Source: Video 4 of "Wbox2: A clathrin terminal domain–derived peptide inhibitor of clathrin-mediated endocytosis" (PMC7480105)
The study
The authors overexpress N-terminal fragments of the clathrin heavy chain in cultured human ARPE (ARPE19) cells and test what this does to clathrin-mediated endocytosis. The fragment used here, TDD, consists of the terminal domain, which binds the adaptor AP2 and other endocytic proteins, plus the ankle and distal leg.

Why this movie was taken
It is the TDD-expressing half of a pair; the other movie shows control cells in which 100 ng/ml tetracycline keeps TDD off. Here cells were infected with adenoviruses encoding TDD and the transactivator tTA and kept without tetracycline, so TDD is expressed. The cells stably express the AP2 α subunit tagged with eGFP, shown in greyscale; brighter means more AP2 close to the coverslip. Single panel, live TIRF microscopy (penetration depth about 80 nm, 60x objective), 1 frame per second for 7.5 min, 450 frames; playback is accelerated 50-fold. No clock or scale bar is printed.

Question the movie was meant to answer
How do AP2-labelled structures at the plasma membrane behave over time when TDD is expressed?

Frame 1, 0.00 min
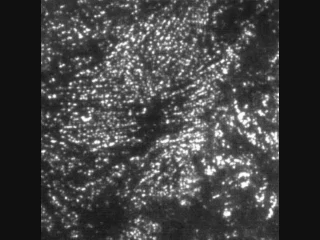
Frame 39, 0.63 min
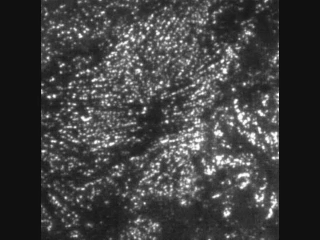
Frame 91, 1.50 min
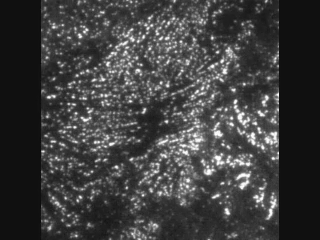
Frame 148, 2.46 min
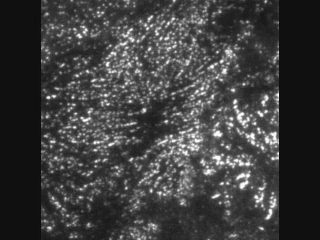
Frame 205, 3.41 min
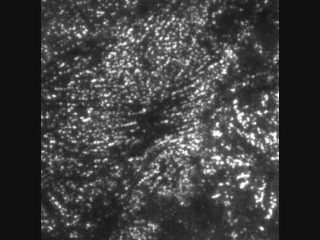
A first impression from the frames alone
TDD may slow the exit of all AP2 sites by one common factor rather than trap a subset. Established in the notes: about 85%, 73% and nearly half of puncta keep a spot at their place at 1, 2 and 7.5 min, against about 50%, 28% and 5% with TDD off. Inference from those rounded figures: the negative log of survival is about four times smaller with TDD at all three times (roughly 4.3, 4.0 and 4). A trapped fraction mixed with normal pits would instead give an early drop at the normal rate followed by a plateau. The near-constant ratio suggests that even the long-lived control sites are slowed in proportion, as if TDD scales a rate-limiting step shared by short and long sites. The notes' half-minute figures give a larger ratio, but that interval is short. The caveat is that the TDD field is more crowded, so chance re-occupation of a place raises apparent survival.

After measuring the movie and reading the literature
Blocked and fast AP2 sites mimic uniform slowing
In one movie of cells making the clathrin fragment, AP2 spots linger far longer than in the control movie, but newly formed spots leave at first about as fast as control ones and only some persist, so the apparent single slowing factor is an averaging effect over mixed fast and stalled sites, which the source paper already describes.

What cannot be tested comes first: there is one movie per condition, TDD itself is invisible, and no dose series was filmed, so cause and cell-to-cell generality stay open.

AP2 spots do stay much longer in the TDD movie. After correction for drift and chance matches, 85% are still in place after one minute and 58% after 7.3 minutes, against 40% and 8% in the control. The reader's ratio also roughly holds beyond 20 s, at 4.3 to 5.6, but it is 1.2 to 3.1 below 10 s.

The conclusion drawn from it does not hold. The ratio is a weak test: a snapshot over-represents long-lived sites, and a synthetic mix of slowly leaking stalled sites with normal ones gives a similarly flat ratio. Such a mix fits better than proportional slowing (rms 0.008 against 0.015, with one more parameter). Stretching the control's time axis fails, the factor drifting from 3.5 to 13. A permanently frozen fraction fails too.

New sites give the direct test. Of 244 clean newborns in the TDD field, 71 were gone by 20 s and 136 by 60 s; survival was 71% and 44%. Control traces injected into the same field gave 73% and 36%; the same traces slowed five-fold gave 90% and 73%. A slow tail follows: 53 of 193 newborns with enough time left lasted at least 120 s. In the three slowest regions newborn survival at 60 s was 39%, against 83% for brightness-matched standing spots, so mixing of cells alone does not explain the contrast.

Some measurements went the other way. A looser newborn definition (281 spots) looked like five-fold slowing; I infer that it includes old sites re-linked after moving, but have not proved it. One of six regions showed no contrast. A simple mixture fits the newborn curve poorly, because TDD newborns vanish faster than control at first. In 34% of strict newborn tracks a spot remained after the end.

The factor is not stable either: 2.3 to 8.2 between regions, and 1.2 to 1.5 in the one clathrin pair, where cell movement also matters.

The source paper already describes the likely answer. Its kymographs of these movies show static lines beside short tracks, and TDD enriches very short-lived clathrin-free AP2 tracks. Mixed lifetime classes are known elsewhere. What remains is a modest refinement: a slow-loss rate and a possible early branch, from one movie.

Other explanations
(a) One common slowing factor for all sites. For: ratio roughly flat beyond 20 s, proportional-hazard rms 0.015; loose newborn definition. Against: stretch factor 3.5 to 13; strict newborns start at control pace (71 of 244 gone by 20 s); ratio 2.3-8.2 across regions; clathrin pair 1.2-1.5. Likelihood 0.08.
(b) A permanently frozen fraction plus normal pits. For: slow tail. Against: fit rms 0.047 with residuals of -0.07 to +0.07; the stalled part decays. Likelihood 0.1 in pure form.
(c) Differences between cells or regions alone. For: ratio 2.3-8.2. Against: newborn-versus-standing contrast remains in the three slowest regions (93 newborns). TDD level is not visible. Contributes, 0.4; sole cause, 0.05.
(d) Crowding or chance re-occupation inflates survival. Against: chance at most 0.09; injected control traces stay short-lived in the TDD field. Likelihood 0.03.
(e) Crowding cuts newborn tracks short. For: 34% ended with a spot still there; doubled-crowding overlay raised early loss from 0.74 to 1.27/min. Against: followed survival reads 0.90 at 20 s for slowed injections in the same field. Likelihood 0.12.

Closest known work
PMC7480105 (source, opened): nearest. Same movies; static plus short-lived AP2 structures already reported. Left as new: only the same-place survival curve, the estimated slow-loss rate and the newborn/standing comparison.
PMC2731173 (opened, passages): long-lived plaques (271±141 s) beside canonical pits (~62 s); same pooling problem; no TDD.
PMC5927468 (opened, passages): CCP subpopulations with different lifetimes and SNX9/dynamin-1 effects on the distribution; different perturbation.
PMC7192580 (DASC) and PMC8488560 (AP2-clathrin contacts): seen in search only, not opened.

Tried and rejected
Raw tracker lifetimes with no empty-place test: crowding splits tracks, not relied on. 'Verified departure' hazards with a loose newborn definition: went against my reading (newborns looked five-fold slowed); set aside because the set probably contains re-linked old sites, an inference. Whole-movie overlay of control on TDD: doubled crowding and left 8 matched slow births; replaced by sparse injection. Mixture fit to newborns alone: poor, rms 0.046. Dim newborns leave faster than bright ones (0.33 vs 0.55 at 60 s, 122 each), so brightness matters. Not possible here: several cells per condition, tetracycline titration, TDD or clathrin level per site.

